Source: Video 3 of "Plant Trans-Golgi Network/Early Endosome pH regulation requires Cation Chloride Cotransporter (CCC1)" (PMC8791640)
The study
The authors ask what CCC1, an ion transporter that carries chloride together with cations, does in plant cells. They compare wildtype Arabidopsis thaliana with ccc1 knockout plants, including how their root cells grow with and without added osmolyte.

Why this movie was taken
It is the wildtype, control-medium member of a set of four time-lapses (wildtype and ccc1, each on control medium or with 150 mM mannitol) used to measure root hair elongation. The labels read "Control" and "WT". Seeds were germinated in medium in one-well microscopy slides and grown vertically; root hairs in the maturation zone were filmed. It is a single panel of transmitted-light microscopy in grey, with no fluorescent marker. The printed clock runs from 0 to 380 minutes; the stated playback (48 min per second at 24 frames per second) means about 2 min per frame, although the methods give one image every 30 s for 6 h. Some frames in the file are repeats. Scale bar 100 µm.

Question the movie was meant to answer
How do the root hairs of a wildtype root change in length over time on control medium, at what rate and for how long?

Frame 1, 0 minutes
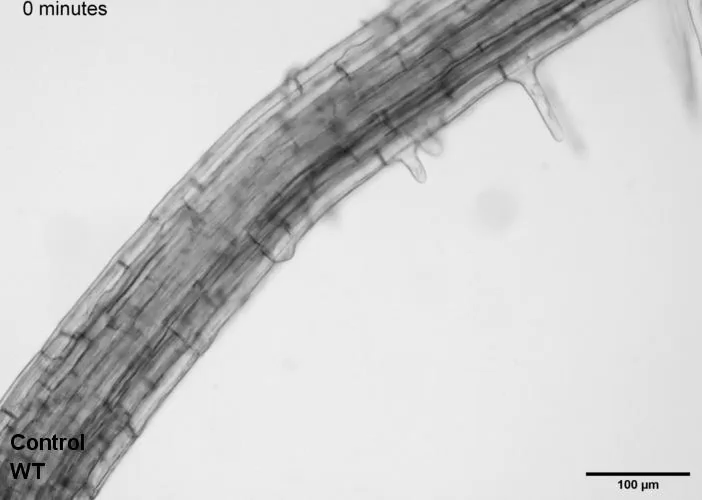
The root's outer epidermis is laid out here as an age series, with the root tip lying beyond the lower-left end and cells getting older toward the upper right. In Arabidopsis, hair-forming epidermal cells (trichoblasts) each push out one tubular outgrowth near their rootward end. ROP GTPase marks the site, the wall loosens into a bulge, and the cell then switches to tip growth: actin-guided vesicles deliver membrane and wall material to the apex, while ion and water uptake sustains the turgor that stretches it. Work in other studies puts wildtype elongation at roughly 1-2 µm per minute. CCC1 moves chloride together with cations, so it could affect the osmotic side of this process; this wildtype root on control medium supplies the baseline.

At time zero, the trichoblasts already occupy successive stages. Rootward cells are smooth-walled and hairless in profile; midway along, one cell has a low bulge just shootward of its cross wall, which fits initiation. Farther up, a neighbour carries a stubby hair of about 25-30 µm, with another short one beside it out of focus, and an older cell bears a hair of about 70 µm. A still frame cannot show which are growing; the bulge and short hairs are probably the best candidates.

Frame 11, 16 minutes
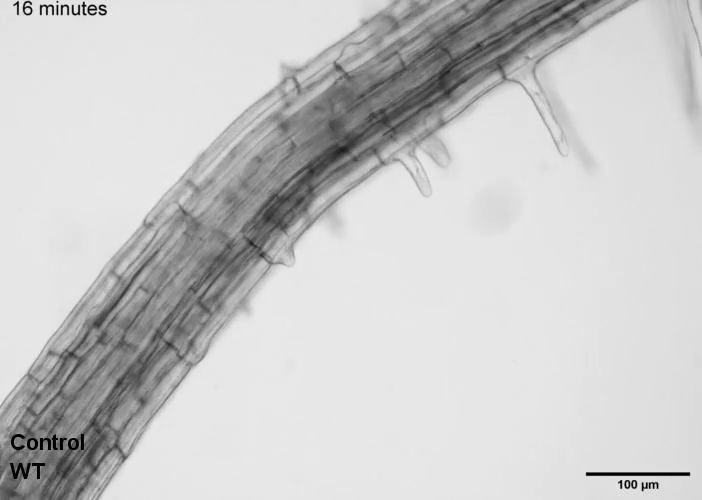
All the hairs that can be followed are elongating, so the 70 µm hair belongs with the growing cells too, not just the bulge and short hairs I favoured earlier. Its tip advances about 15 µm in 16 minutes, and the stubby hair gains a similar amount, roughly 0.9 µm per minute each. Their shafts keep their width while the domed apex moves out, as expected if new wall is added only at the tip.

The initiating trichoblast now carries a narrower nub on its broad bulge, probably the switch from wall bulging to tip growth. The next trichoblast rootward, smooth before, swells beside its cross wall, consistent with a new initiation.

Meanwhile the youngest cells are still elongating: their cross walls move rootward and the spacing between them widens by about 8-13%, while walls around the established hairs barely shift. Hair outgrowth thus follows as turgor-driven elongation of the cell body fades.

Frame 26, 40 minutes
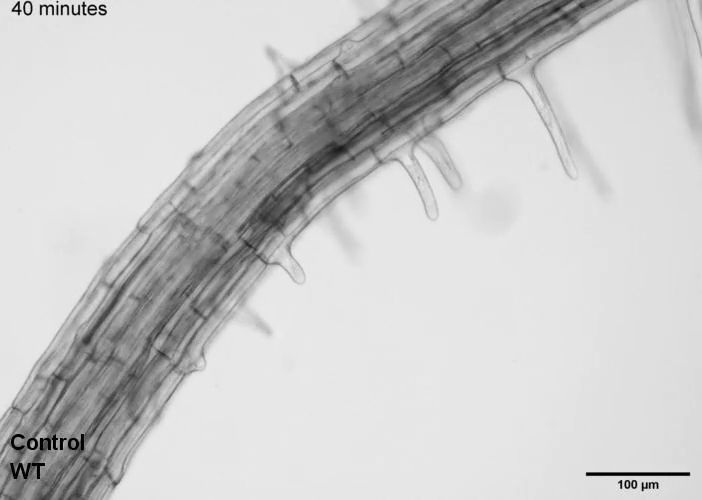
The established hairs keep tip-growing at a nearly constant rate. The oldest measured hair gains about 24 µm in 24 minutes, reaching roughly 110 µm, and the formerly stubby hair adds about the same, so both run near 1 µm per minute despite their different lengths. The similar rates suggest that each apex sets its own pace through secretion and wall yielding, with enough ion and water uptake to maintain turgor as the hair's volume increases.

The trichoblast with the narrow nub now bears a true cylindrical hair, confirming its switch to tip growth. Its rootward neighbour follows: its swelling broadens first, and only late does a small dome push out from it. That cell's body lengthens by about 7%, while the next cell rootward, still hairless, stretches by about 15%, supporting a gradual handover from body elongation to hair outgrowth, with some overlap. On the opposite flank, a short hair also lengthens and a new bump appears.

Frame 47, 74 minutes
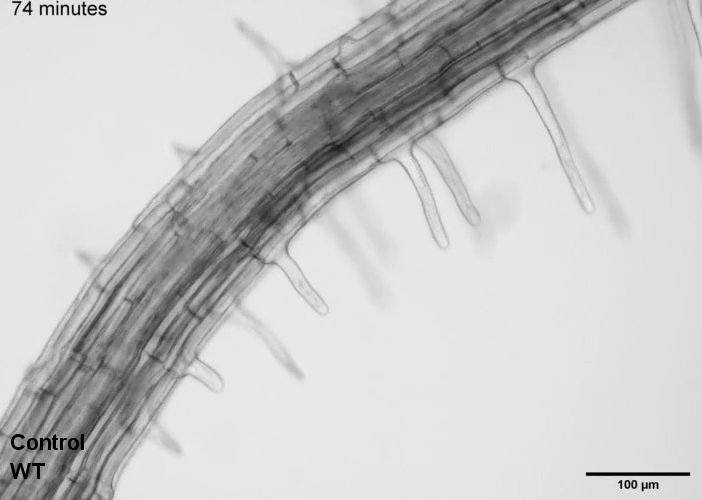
The root is recruiting more trichoblasts while hairs already in tip growth keep going. The oldest measured hair adds about 36 µm in 34 minutes, near 145 µm total, and the formerly stubby hair gains about 30 µm, so both remain near 1 µm per minute with no sign of ageing. An out-of-focus hair between the two youngest sharp ones advances about 50 µm, roughly 1.5 µm per minute, even in projection. Pace therefore varies between cells, perhaps with secretion or wall yielding.

The youngest profiled trichoblast turns its dome into a 30-35 µm tube. Its tip starts slowly and then speeds up, consistent with its apical secretory machinery becoming established after initiation. Its cell body lengthens by only about 4%, so that elongation is winding down.

Farther rootward, a slight bump on an out-of-focus epidermal cell becomes a short hair, and bumps on the opposite flank extend too. The in-focus cell just rootward of the youngest hair, smooth before, now flares outward beside its rootward cross wall, the same swelling that preceded the last two hairs, so it is probably initiating as that end slides out of the field. Its body has still stretched by about 9% by 56 minutes.

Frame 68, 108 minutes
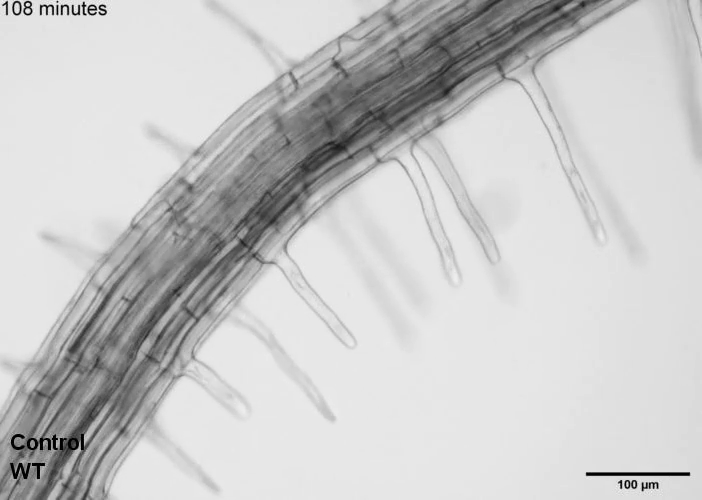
The trichoblasts recruited during the first hour now have working tip-growth machinery. The youngest profiled hair has roughly doubled, from about 35 to 70 µm, at about 1 µm per minute, so its slow start has given way to sustained elongation. The oldest hair adds about 34 µm, reaching about 180 µm, still without slowing. Other hairs gain 35-50 µm, and the out-of-focus hair flagged earlier as fast keeps its 1.5 µm per minute lead. Pace thus seems to be a persistent property of each cell rather than of its hair length.

At widths of about 10-13 µm, 1 µm per minute means roughly 80-130 µm³ of new volume each minute. Most is probably vacuolar, so solute and water uptake must keep pace with secretion. Denser contents travel behind each advancing apex, probably cytoplasm and perhaps the nucleus, which in other work trails the growing tip (PMC13596882).

On the opposite flank, the latest bump becomes a hair that leaves the field. The trichoblast bearing the youngest hair now lengthens by less than 1%, so its body elongation has ended. The flared rootward end of the next cell lies outside the field, so its hair cannot be followed.

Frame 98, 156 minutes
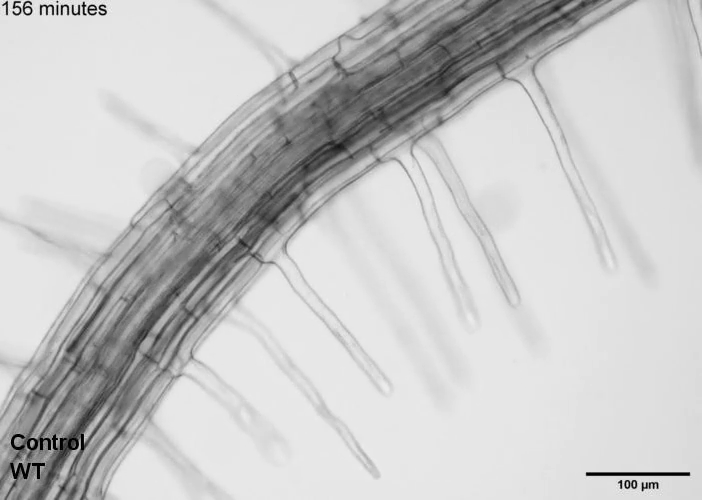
Tip growth is starting to wind down in the oldest trichoblasts while younger ones keep going, so an age limit is emerging. The oldest measured hair adds only about 28 µm in 48 minutes, reaching roughly 207 µm. Its pace falls from about 0.8 µm per minute in the first half to about 0.4 in the second, and an out-of-focus hair beside it gains a similarly small amount. The hair's softer tip could mean slight bending out of the plane, which would exaggerate the slowing. In other studies, ageing hairs lose RSL4, a transcription factor that promotes growth, and secretion at the apex declines; that is probably beginning here.

The formerly stubby hair still runs near 0.9 µm per minute. Both younger profiled hairs gain about 55 µm, near 1.2, and the fast out-of-focus hair holds about 1.4. On the opposite flank, a blurred hair grows at about 1.5.

My earlier view that pace is independent of hair length therefore needs correcting: cells differ, but the longest hair is also slowing.

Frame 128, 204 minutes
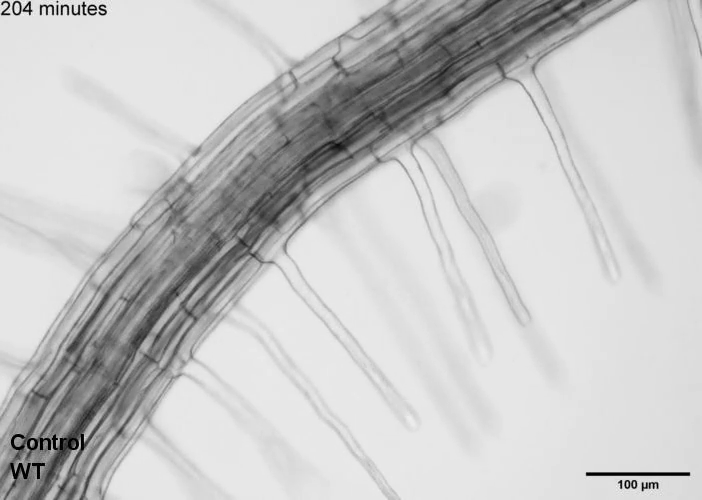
Tip growth is now ending cell by cell. The oldest measured hair adds only about 9 µm in 48 minutes, roughly 0.2 µm per minute, and the blurred hair beside it barely advances. A third hair, the companion of the formerly stubby one, falls to about 0.4 µm per minute, slower late than early. The formerly stubby hair still gains about 32 µm, near 0.7 µm per minute, and reaches roughly 210 µm, about the length at which the oldest had already slowed. My link between slowing and hair length therefore needs refining: each cell's own age or programme fits better.

Younger hairs continue, though not all at full pace. The next profiled hair rootward adds about 40 µm, near 0.8 µm per minute and down from 1.2, while the fast hair keeps about 1.3-1.4 until its tip leaves the field early in the interval. The youngest profiled hair goes out of focus and cannot be measured.

The slowing hairs keep their width and shape, so turgor collapse is unlikely; reduced apical secretion and a stiffening tip wall are probable. Epidermal cross walls hold position, so cell-body elongation here has essentially ended.

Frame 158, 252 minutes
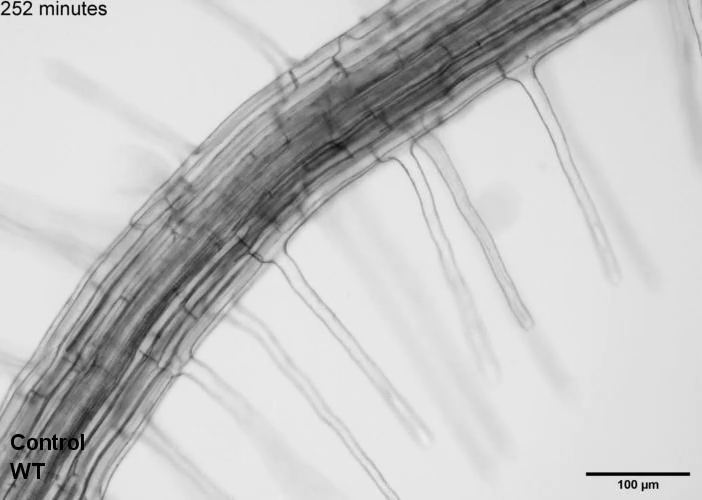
Tip growth is now winding down in most of the hairs that can be followed, not just the oldest. The oldest measured hair gains about 2 µm in 48 minutes, so it has practically stopped near 220 µm, and the companion of the formerly stubby hair adds only about 5 µm. The formerly stubby hair and the next profiled hair rootward each advance about 20 µm, around 0.4 µm per minute, half their previous pace. The blurred hair on the opposite flank slows to a similar rate, while other out-of-focus hairs still manage about 0.6.

The two profiled hairs began at different times but slow together at about 210-230 µm. That weakens my purely age-based explanation: a length-linked limit, or a condition shared across the root, is also possible. Stopped hairs keep their width and domed tips, so turgor probably persists while delivery and yielding of apical wall decline. Cross walls stay put, and no new bulge appears in profile.

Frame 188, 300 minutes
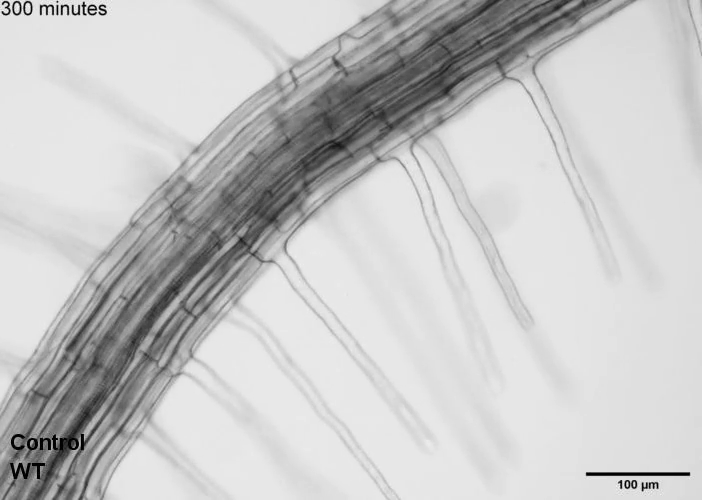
Root hair elongation has nearly ended in every hair whose tip can still be followed, and the contents of stopped hairs begin to pull back from the tip. The oldest measured hair and the companion of the formerly stubby hair show no measurable advance in 48 minutes. The formerly stubby hair and the next profiled hair rootward gain only about 7-10 µm, near 0.2 µm per minute, more of it early.

In the blurred hair beside the oldest, a dense body that had stayed behind the growing apex slides some 50 µm toward the base, at roughly 1-1.5 µm per minute, while its tip stays put. Darker contents in the oldest hair also shift back, by about 25-30 µm. Without a label this is probably the nucleus with surrounding cytoplasm, released once growth no longer holds it near the tip.

The four sharp hairs finish at about 200-240 µm but not together: the oldest and the companion stopped well before the other two. A growth programme tuned cell by cell fits this better than a strict length limit, though a shared change in the medium is not excluded. Shafts and domed tips stay intact, arguing against gross turgor loss; cross walls hold position.

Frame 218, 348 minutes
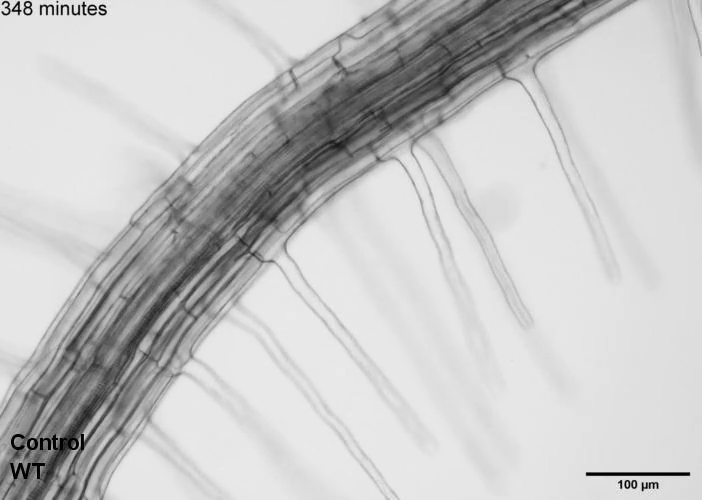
The root's measurable hairs have stopped elongating, and the retreat of their contents spreads to the cells that stopped later. The oldest measured hair, the companion, the formerly stubby hair and the next profiled hair rootward all keep their tip positions to within a few µm over 48 minutes. In the companion a dense body slides about 50 µm toward the base, and in a blurred hair on the opposite flank the dense contents leave the tip, while in the blurred hair beside the oldest they reach the shaft base. Probably the actin organisation that kept nucleus and cytoplasm near the apex is dismantled as each cell stops, and the vacuole occupies more of the tip; neither is labelled here. Shafts stay straight and full-width, which argues against collapse.

This completes the wildtype baseline: near 1 µm per minute for about three hours, then one to two and a half hours of decline. Counting back to each hair's likely start gives about four to five and a half hours of growth per cell; other work reports up to about six hours (PMC3792037). Arrests were staggered by at least an hour and a half, as were the starts, which favours a timed programme over a shared limit, without excluding one.

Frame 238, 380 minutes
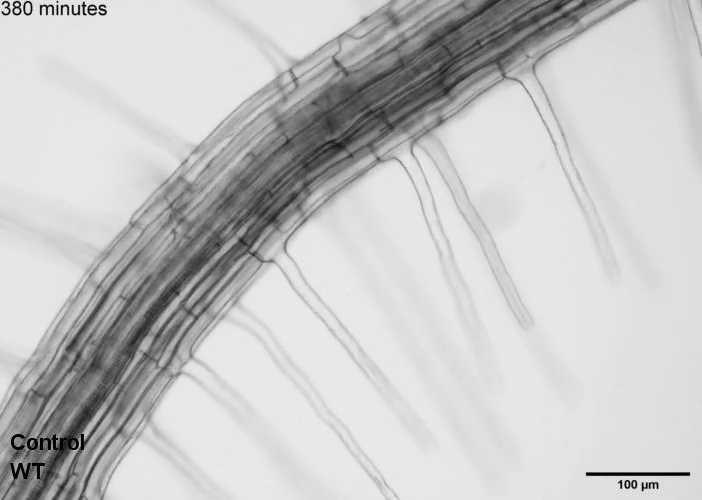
The root hairs have stayed arrested: over these last 32 minutes the oldest measured hair, the companion, the formerly stubby hair and the next profiled hair rootward hold their tips in place. With the previous 48 minutes, that is about 80 minutes with no more than a few µm of advance, below roughly 0.05 µm per minute, so this is probably a lasting end to tip growth and not a pause. Inside the late-stopping hairs the retreat continues: dense contents slide back by about 40 µm or more in the next profiled hair rootward and in a blurred hair on the opposite flank. The retreat thus follows the order in which these hairs stopped, so it looks like a consequence of arrest in each cell. No new bulge appears in profile and the epidermal cross walls hold position, so these trichoblasts behave as mature cells.

I leaned too hard on hair shape as evidence for turgor: a stiffened wall could keep a shaft straight after a moderate pressure drop, so the frames exclude only gross collapse. Loss of apical secretion and wall yielding remains my favoured cause, but reduced ion and water uptake is not excluded. The ccc1 and mannitol movies can be compared for rate and duration separately.

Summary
Trichoblasts of the root epidermis stop elongating as cells and each push out one hair, which tip growth extends. Vesicles probably deliver wall and membrane to the apex, while ion and water uptake maintains turgor. At time zero, cells ranged from hairless through a low bulge and short hairs to a hair of about 70 µm. By 16-40 minutes the bulge had become a hair and the next rootward trichoblast was initiating; by 74 minutes hairs lined both flanks and one more cell was flaring as it left the field. Established hairs grew near 1 µm per minute with steady width, as new wall was added at the tip.

The oldest measured hair slowed by about 156 minutes and practically stopped by 204-252, near 220 µm. Its neighbours slowed at about 180-250 minutes and stopped between about 220 and 310, spanning roughly 200-240 µm. Nothing measurable grew from 348 to 380 minutes. After arrest, dense contents that had trailed the growing apex slid back toward the base, cell after cell, probably the nucleus and its cytoplasm. The cause of arrest is not visible; fading secretion and a stiffening tip wall are my guess, and reduced ion and water uptake remains possible.

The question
Wildtype hairs elongate at about 0.8-1.2 µm per minute, and up to about 1.5 in the fastest, then decline over one to two and a half hours to arrest. Between 0 and 74 minutes the oldest hair gains about 72 µm; the next 82 minutes add about 59, and 156-300 only about 10. The hair that began as a bulge gives the best duration: it starts by about 16 minutes, is within a few µm of its final length by about 260 and stops by about 300, so it grows for four to five hours.

The movie answers rate and slowing clearly for this root, but duration only partly. Older hairs began before filming, and several younger ones blur or leave the field. One root cannot give population variation.

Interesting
1. Hairs stopped at staggered times, over at least an hour and a half, much as they had started. This fits a timed programme in each cell; in other work, hair length follows how long the RSL4 protein persists (PMC5111604). In the companion ccc1 and mannitol movies, young hairs keep growing after older neighbours in the same field have stopped, which argues against an imaging-wide limit. Confidence in the pattern is moderate, in the cause low. An RSL4 reporter filmed over a wider field would test it.

2. Dense contents followed each growing tip, then retreated at roughly 1-1.5 µm per minute after arrest, in the same order in which those hairs stopped. The nucleus is known to trail the growing tip (PMC13596882), so it is the likely body, moved perhaps by reorganised actin. Confidence in the movement is fairly high, in its identity moderate. Nuclear, vacuolar and actin markers would test it.

3. One out-of-focus hair held 1.4-1.5 µm per minute while neighbours ran near 1, suggesting that secretion, wall yielding or ion uptake differs between cells. Confidence is moderate, because depth affects projected length and few hairs were followed. Three-dimensional tracking with ROP, calcium and vesicle markers could find what predicts pace.

4. Cell-body stretching faded as hairs emerged: cross walls moved early, then held position from about 110 minutes, with some overlap between the two. This could mean wall loosening is handed from the flanks to one site. Confidence in the sequence is fairly high, in a causal link low. Tracking cell length and ROP patches together, then altering elongation with auxin or ethylene, would test it.

